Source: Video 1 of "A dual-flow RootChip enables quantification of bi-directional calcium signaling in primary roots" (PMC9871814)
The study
The authors grow Arabidopsis thaliana primary roots in a microfluidic chip with inlets at both ends of the root chamber. They apply salt (NaCl) or polyethylene glycol, as osmotic stresses, from the root tip or from the differentiation zone, on one or both sides, and image calcium.

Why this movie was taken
It is the example of salt applied to both sides of the root from the differentiation zone (shoot) end. A 9-day-old root expressing the cytosolic calcium sensor G-CaMP3 (green, brighter when calcium rises) receives 100 mM NaCl in half-strength MS medium through inlets A and B, at 20 µL/min. Single panel, widefield epifluorescence, 5x lens. The root lies horizontally; the paper does not state its orientation here, but the tapering right end is presumably the tip. The printed clock runs from 0 to 2 min 58.7 s, about 1.9 s per frame in this file. The printed scale bar is 200 µm (the caption says 290 µm).

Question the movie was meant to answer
Does calcium change in the root after salt is applied from this end, and if so when, where, and does the change move?

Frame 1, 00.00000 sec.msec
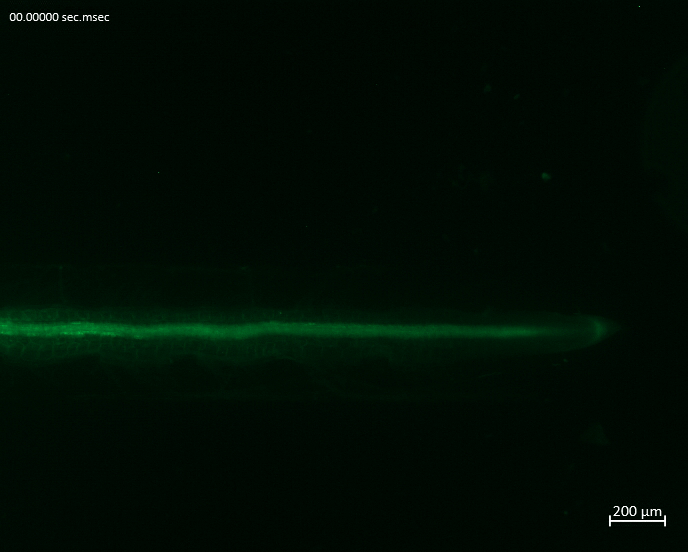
This is a living Arabidopsis primary root, with the vascular stele at its core, endodermis, cortex and epidermis around it, and a meristem under the root cap at the tapering end. Its cells normally hold cytosolic calcium near 100 nM by pumping it into the wall, vacuole and ER, so opening channels lets calcium rush in as a signal. In other work, salt raises root calcium within seconds, through both ionic and osmotic sensing. This feeds the SOS pathway, which exports sodium, and local salt can start a wave that travels through cortex and endodermis. Here salt comes from the shootward end, so a response could follow the arriving solution or spread from cell to cell.

The root looks at rest. G-CaMP3 is strongest along the stele and fades out just behind the tip, with a small bright patch at the cap. Cortex and epidermis show only faint cell outlines, as expected if large vacuoles press the cytosol into a thin layer. The bright stele need not mean higher calcium: its narrow, cytoplasm-rich cells and sensor expression could explain it, since G-CaMP3 reports on a single intensity. Nothing shows that salt has arrived, so this frame serves as the baseline.

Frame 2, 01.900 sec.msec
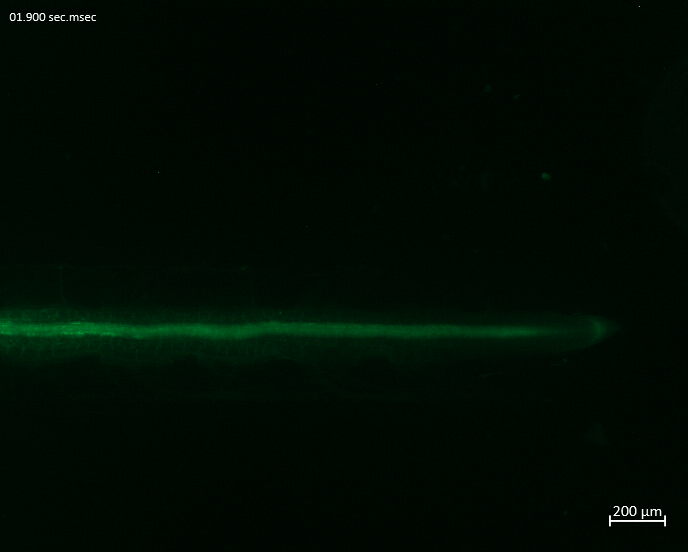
The root is still at rest: after 1.9 s, no tissue shows a calcium rise that can be told apart from frame-to-frame variation. G-CaMP3 in the stele keeps the same pattern, with the same bright strands at the shootward end, and the cortex, epidermis and cap patch do not brighten. The whole field is very slightly dimmer, including material outside the root, so this is more likely illumination or early bleaching than calcium being pumped out of the cytosol.

The quiet interval does not show that the cells are insensitive to salt. The frames carry no marker for the solution, so the 100 mM NaCl may not have reached these cells yet, or it may have arrived without having opened enough calcium channels to shift the sensor. The unchanged stele also fits the earlier reading that its brightness is a steady feature of sensor expression and dense cytoplasm, though a steady resting calcium difference would look the same.

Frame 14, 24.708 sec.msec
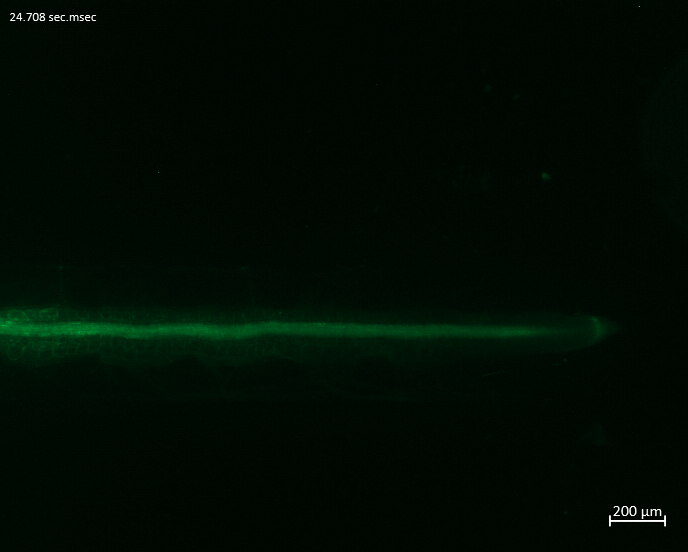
Outer cells at the shootward end have begun to raise cytosolic calcium, the first response that stands out from frame-to-frame variation. G-CaMP3 brightens gradually from about 8 s on one flank of the stele and about 15 s on the other, and by 24.7 s it outlines individual cells, probably epidermis or cortex, as their thin cytosol lights up around the vacuole. The response is strongest along one flank, where it ends abruptly at what looks like a cell boundary about 200 µm (printed scale) into view. That edge stays put while the cells inside it brighten, so no travelling wave is evident yet.

Starting at the end where salt enters fits sodium and osmotic stress reaching outer membranes first and opening calcium channels, though a signal relayed from cells out of view could look the same.

A second, separate site is also starting: cells at the outer edge of the cap, on the same side as the stronger flank, begin to brighten at about 23 s and are some 25% above rest by 24.7 s. Nearly 2 mm of quiet root lies between the two sites, so the cap is probably sensing something locally rather than receiving an outer-cell wave. The stele shows no clear rise, and changes this local argue against a lamp change.

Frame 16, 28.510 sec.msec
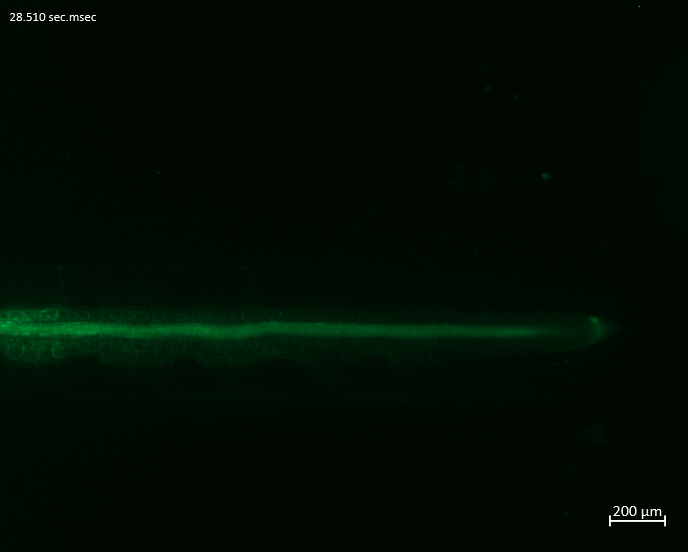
The shootward outer cells are still raising their cytosolic calcium, and neighbours closer to the tip are starting to join in. G-CaMP3 climbs gradually over these 3.8 s. On the stronger flank it now lights most of the cell group rather than just its outlines, while on the opposite flank it traces more rounded cells.

The sharp boundary near 200 µm has not moved. This suggests these cells differ from those beyond it in salt exposure, channel activity or sensor expression, or that few calcium-releasing signals cross it. Beyond it, outer cells gain a little on both flanks, by about 15-20% near 300-450 µm and only 6-8% at 700-900 µm, without a crisp front. The small gain appears along this whole stretch at once, which would suit salt spreading quickly along the surface or a fast signal better than a slow relay from cell to cell.

The shootward stele looks a little brighter, but in widefield it collects light from the cells above and below. At the cap, the cells at one outer edge have clearly raised their calcium, now more than half above rest, while the rest of the cap is nearly unchanged. This is a real local response at the tip, starting almost at the same time as the shootward one.

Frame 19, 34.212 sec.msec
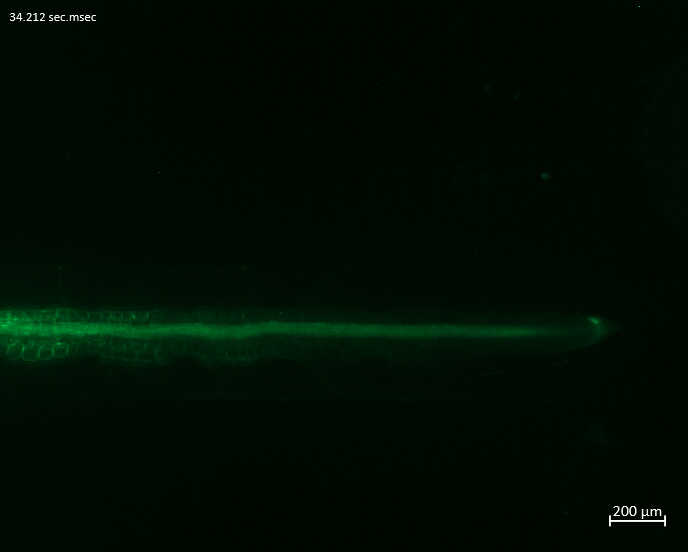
The calcium response has now spread tipward, and it did so almost in one step. Outer cells beyond the boundary near 200 µm have raised cytosolic calcium, and G-CaMP3 outlines them brightly to roughly 500-550 µm (printed scale) and more weakly, about 25-30% above rest, out to about 880 µm on both flanks. The shootward cells reached half of their rise at about 25-29 s, whereas cells everywhere between 300 and 880 µm reached it at about 31-34 s, with little order among them. The boundary was therefore a delay of several seconds rather than a lasting block, which weakens my suggestion that few signals cross it.

On the opposite flank, the rounded shootward cells brighten as rings, because calcium is rising in the thin cytosol around their vacuoles. Near-simultaneous recruitment over nearly 600 µm on both flanks would fit solution sweeping along the surfaces, or a signal travelling at roughly 200 µm/s or more, too fast to resolve well at one frame per 1.9 s.

The shootward stele is also brighter, perhaps partly from overlying cells. The responding edge of the cap has doubled its signal while outer cells between it and about 900 µm remain quiet, so its rise did not come from a continuous outer-cell wave.

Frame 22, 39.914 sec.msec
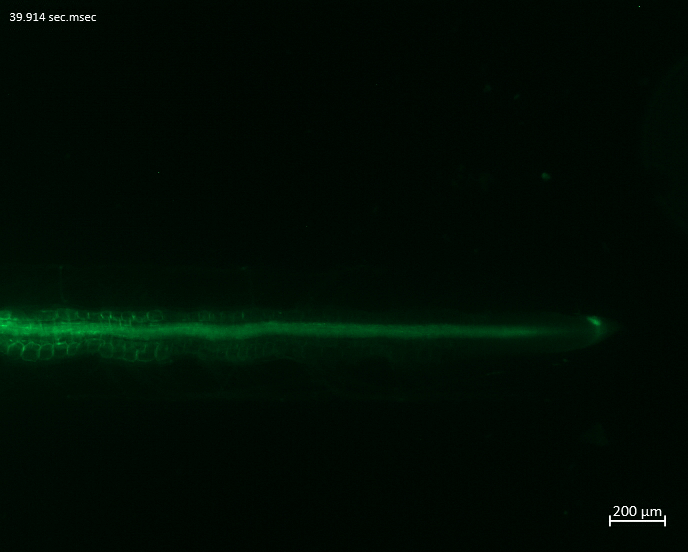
The first calcium response is now at its height over most of the shootward root, and it is gaining strength rather than ground. Outer cells from 300 to about 880 µm (printed scale), which rose together a few seconds earlier, reach or approach their maximum on both flanks, and the weaker group at 700-880 µm becomes clearly outlined only because its gain has grown. The farthest responding cells are no nearer the tip than before, and beyond about 900 µm the change is at most 5-10%, which could be light from neighbours. At the shootward end the cells that lit first are already dimming, to about two-thirds of their peak on one flank, so each zone is at a different stage: pumps are probably clearing calcium where entry began earliest.

Recruitment is patchy: cells around 600-700 µm rise only about half as much as those beyond them, perhaps through differences in salt contact or sensor expression. The shootward stele also brightens, so inner tissue may be joining in, though overlying cells contribute light.

At the cap, the bright group widens from the outer edge toward the root axis, as if calcium is rising in successive cells inward. Outer cells behind the cap remain quiet, which supports a separate local rise.

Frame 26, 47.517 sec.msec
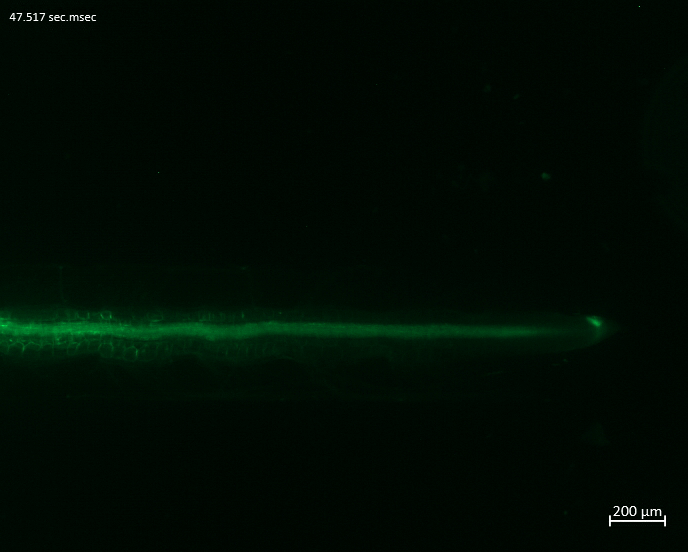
The outer cells that responded first are now past their peak, so calcium here is a transient. G-CaMP3 began to fall in the shootward cells at about 36 s and has almost returned to rest there on one flank; the 350-600 µm group follows from about 42 s, roughly the order in which they lit. Pumps returning calcium to the wall, vacuole and ER would produce this, probably as the channels close. Recovery is uneven: individual cells stay bright near 380 and 490 µm, and at 700-880 µm cells on one flank keep most of their gain while those on the other have lost about half.

On the opposite flank the outer faces of the rings disappear, while outlines next to the stele persist and the shootward stele stays bright. The response may be passing inward to cortex or endodermis, but salt drawing water out could also shrink or shift cells out of focus.

No clear new recruitment appears beyond about 880 µm, so the limit reached at the start of the response has held. The cap goes its own way: its bright group is still strengthening and extending inward while the shootward cells recover.

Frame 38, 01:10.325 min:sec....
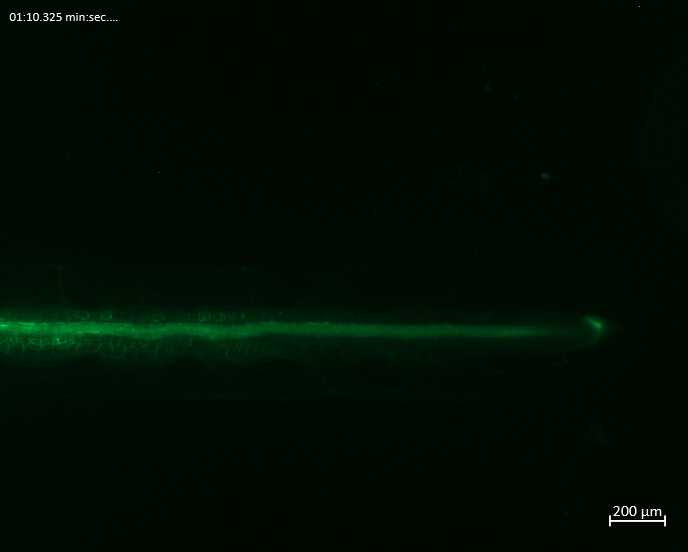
The outer cells finish their first recovery, and the remaining signal shifts inward, both in the shootward root and at the cap. G-CaMP3 falls along both flanks until about 57-60 s, leaving thin outlines, probably as pumps clear calcium faster than it enters. It then stops falling and begins a slow gain, so clearance and entry are roughly balanced rather than the cells having returned fully to rest. Recovery is uneven: a cell cluster beside the stele near 200 µm brightens from about 55 s and stays bright, perhaps from a later local influx, and cells at 700-880 µm on one flank never lose their signal.

In the shootward stele, long strands stand out to roughly 450 µm and brighten from about 60 s on one side of the stele, while the other side stays level. Vascular files or neighbouring cells may be raising calcium, although local tissue movement as salt draws water out could also sharpen them.

Outer cells beyond about 880 µm still show no clear rise. At the cap, the outer edge that lit first dims from about 51 s, cells farther in peak near 61 s, and the brightest part now lies closer to the root axis. Calcium is thus passing slowly inward through the cap, cell after cell, behind which the first cells recover.

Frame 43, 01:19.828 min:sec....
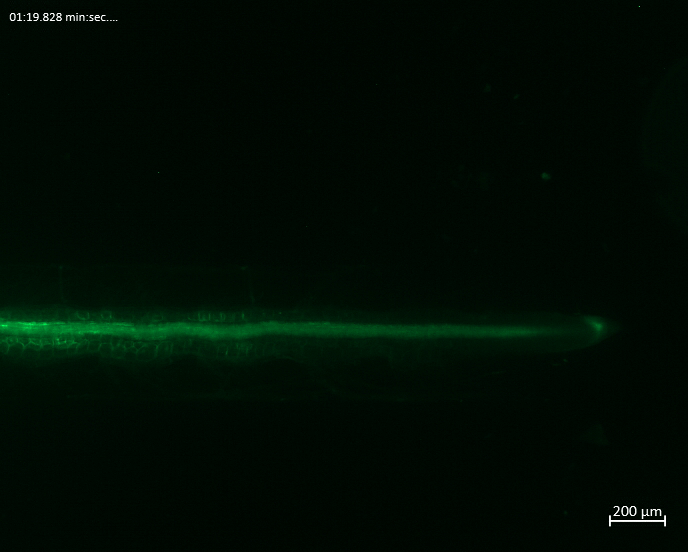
The shootward root is gaining calcium signal in its inner tissue and, more weakly, in the outer cells again. G-CaMP3 climbs gradually in the stele strands out to roughly 450 µm (printed scale). Signal summed across the full width of the root grows over these 10 s, from about 20-28% to 25-38% above rest between the shootward end and 880 µm, so fading of overlying cells or a change of focus, which would only redistribute light, does not explain it. Vascular or neighbouring inner cells may be raising calcium later than the surface cells, as expected if salt or a relayed signal takes time to move inward.

Outer cells also regain outlines on both flanks, near the shootward end, at 350-600 µm and at 700-900 µm. The stele closer to the tip keeps the same sharpness throughout, which argues against a general focus shift, so a weak second influx is the better reading. The cells concerned are those that responded before, and none beyond their limit clearly responds.

The cap's signal dims at its outer edge and becomes concentrated near the root axis, as cells that lit first clear their calcium.

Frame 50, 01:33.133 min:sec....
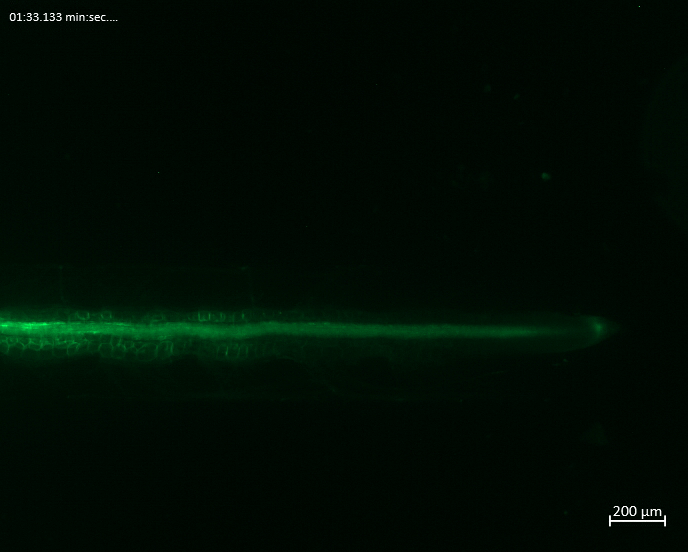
The outer cells are raising cytosolic calcium a second time, more clearly than before. The slow gain that followed the first recovery steepens from about 83 s on both flanks, and G-CaMP3 redraws the rings at 280-390 µm (printed scale), the group at 400-600 µm that had faded, and the cells at 700-880 µm. These places strengthen nearly together, with no front moving between them. That suits cells that have already met the salt and are re-admitting calcium, perhaps through continued sodium entry or water loss, better than a new wave from the shoot end.

Signal summed across the root reaches about 40-55% above rest, as high as in the first response, and the tipward stele and the root hairs keep their sharpness. Refocusing is therefore not the main cause. The shootward stele brightens too, partly perhaps from light of overlying cells.

Beyond about 900 µm the outer cells on one flank may be starting to gain, by 10-15%, but light from neighbours could add to this, so the tipward limit still broadly holds. At the cap, only a small spot near the root axis remains: calcium has been cleared from the edge inward, in the order in which it rose.

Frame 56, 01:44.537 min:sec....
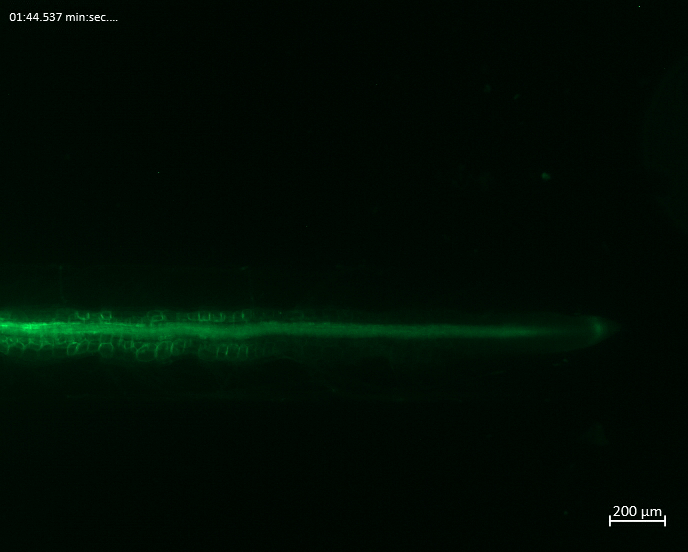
The shootward outer cells strengthen their second calcium rise, which now exceeds the first over most of their length. From about 97-99 s, G-CaMP3 marks the cells at 250-390, 450-610 and 700-890 µm (printed scale) more distinctly on both flanks, and signal summed across the root climbs well past the level of the first response. Several closed rings become rounded or U-shaped, with the cytosol brightest beside the stele and faint on the outer face. Shrinking protoplasts, as salt draws water out, could do this, but no wall marker shows whether membranes have pulled away.

Over the same seconds, the shootward stele strands blur into a broader glow, while the stele nearer the tip stays equally sharp. Light from the active cells above and below it, with some local displacement of tissue, explains this better than a shift of the whole focal plane, so the second rise is probably a true calcium rise. The stele's own calcium level cannot be judged through the blur.

Outlines between about 950 and 1,250 µm on one flank strengthen gradually to some 20-25% above rest, so cells that sat out the first response are being drawn in, without a crisp front. The cap is back near its resting pattern.

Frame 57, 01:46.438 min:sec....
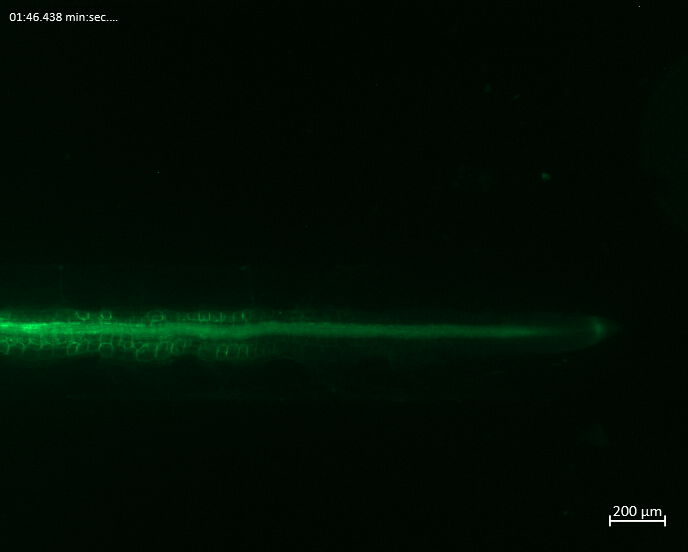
The shootward outer cells still hold their second calcium rise, with at most a small gain over these 1.9 s. G-CaMP3 draws the cells at roughly 380-600 and 720-900 µm (printed scale) slightly more completely. Short cross-outlines between the rings and the stele, near 350-480 µm, are also a little clearer. These may belong to cortex or endodermis cells, which would fit calcium rising inward, but the stele beneath also looks marginally brighter and a small focus change could reveal them equally well.

The rounded and U-shaped cells keep their shape and position, so no further shrinkage is visible. Where rings look more complete, the outer cytosol was probably just dim before, which slightly weakens my suggestion that many protoplasts were shrinking.

The cap shows no renewed rise. The strongest response remains in cells that already reacted, suggesting sustained calcium entry there; on one flank the weaker gain beyond 900 µm continues its slow build-up, too gradual to show movement in a single step.

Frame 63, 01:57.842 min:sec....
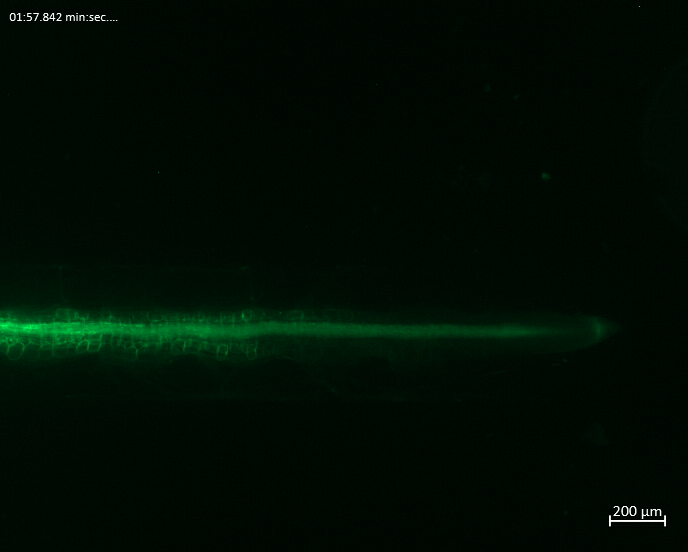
The second calcium rise passes its peak in many outer cells, while inner cells and cells farther toward the tip are still gaining. G-CaMP3 is highest at about 108 s over most of the flanks to 880 µm (printed scale). It then fades in the U-shaped cells near 280-390 µm on one flank and in several rings between 350 and 880 µm on the other, as outlines beside the stele fill in. Fuller, rounded outlines also appear outside the fading U-shapes at about 230 and 880 µm, near root-hair bases. These are probably epidermal cells, so the U-shapes may be cortex cells, and my suggestion that they were shrinking protoplasts weakens further.

Neighbouring cells therefore take in and clear calcium at different times, with an inward drift. The stele strands sharpen again to roughly 500 µm, so some local tissue movement, perhaps from water loss, probably adds to the change.

The response has also spread tipward on one flank: cell outlines from about 950 to 1,250 µm are now visible and about 40% above rest, still rising while cells behind them decline. On the other flank it ends sharply at a cell boundary near 900-920 µm. The late gain lags the rest by some 10 s, which would fit salt reaching these cells later or a slow relay. The cap shows no renewed rise.

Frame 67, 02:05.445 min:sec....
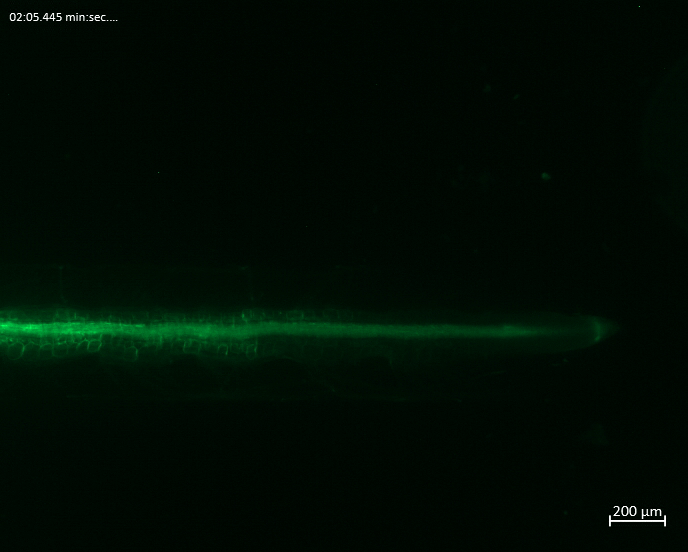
The shootward outer cells are now easing out of their second calcium rise, as pumps probably begin to outpace entry. G-CaMP3 dims in the large ring about 60 µm (printed scale) into view, in the rings near 790 µm, and in the rounded cells near root-hair bases at about 230 and 880 µm. Connected cells at 310-360 µm beside the stele hold out longest there. The decline has no simple shoot-to-tip order within the shootward zone, unlike the first recovery, which suits cells controlling their own calcium better than a passing wave. The late-joining cells at 950-1,250 µm on one flank are only now at their maximum, about 45% above rest, so they follow the rest by 10-15 s.

Signal summed across the root falls together with the outlines, so calcium is truly being cleared and focus is not the main cause.

Two new local responses begin near the tip. At the cap, a small spot appears from about 120-123 s at the outer edge opposite the one that responded first. On the margin of the stele, roughly 300 µm behind the cap, a cell or small group of cells also starts to brighten. No outer-cell front links either to the shootward zone, so salt arriving locally or a signal through inner tissue are the likelier triggers.

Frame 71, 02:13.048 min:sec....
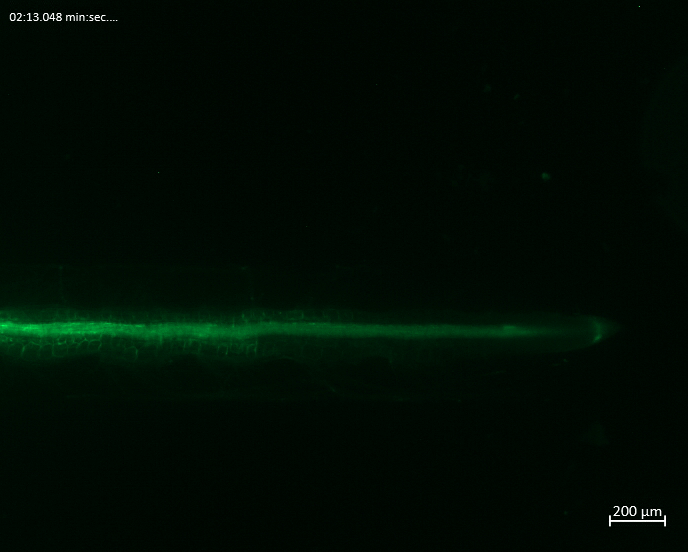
The shootward outer cells continue to lose their second calcium rise, and the cells beside the stele that had held out now join in. G-CaMP3 fades steadily over these 7.6 s in the large ring near 60 µm (printed scale), in the connected cells at about 200-360 µm, and in the rounded cells near 880 µm. The outer faces fade most, leaving thin inner and cross-outlines. Signal summed across the whole root width drops from about 60% to 40% above rest, so pumps clearing calcium explain the fading better than a change of focus, which would move light between layers without removing it.

The stele strands look finer, now also beyond 600 µm, because the haze from the cells above and below them is lifting. The shootward stele dims somewhat over the same seconds, yet stays well above rest, so inner cells may be holding raised calcium longer than the surface.

Near the tip the opposite happens. The spot at the second cap edge grows stronger, and the cells on the stele margin about 300 µm behind the cap sharpen into a compact bright streak, about 30% above rest. Each is confined to a few cells, and neither is preceded by activity in the outer cells behind it.

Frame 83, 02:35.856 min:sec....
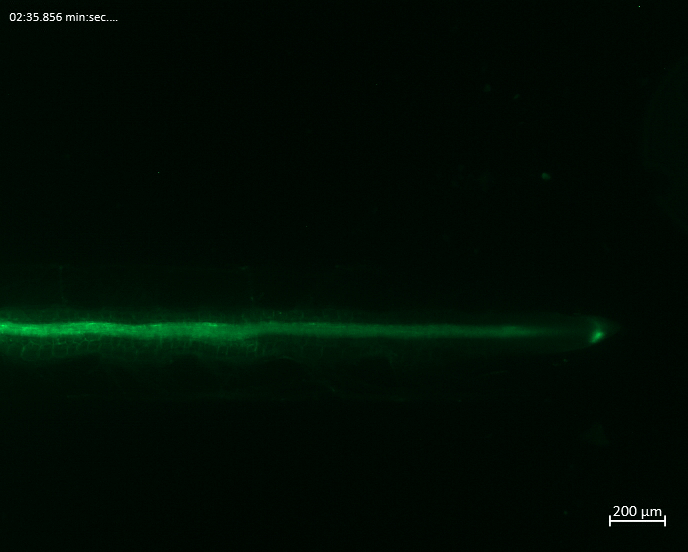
The shootward outer cells are close to finishing their second calcium transient, while the cap mounts a second, strong one from its other side. On both flanks, G-CaMP3 outlines fade into a faint haze by about 143 s and then level off, with thin cross-outlines left beside the stele, consistent with pumps restoring low cytosolic calcium.

At the cap, the spot at the edge opposite the first responder brightens steeply from about 133 s to roughly three times its resting signal, and spreads inward until cells on the root axis are also lit. This repeats the first cap response in mirror image, edge first and axis later, which tip movement could not produce. Salt arriving at this side of the tip later than at the other would explain it, although no tracer shows the solution. The cells on the stele margin behind the cap pass their own peak near 140 s and fade, so they too made a transient.

Outer cells between about 1,250 µm (printed scale) and the cap stay quiet, which argues against a continuous outer-cell wave. The shootward stele stays bright and becomes smoother and wavier, as uneven shrinkage from water loss might bend it. At 700-860 µm it begins to gain signal from about 142 s, after the outer cells there have dimmed.

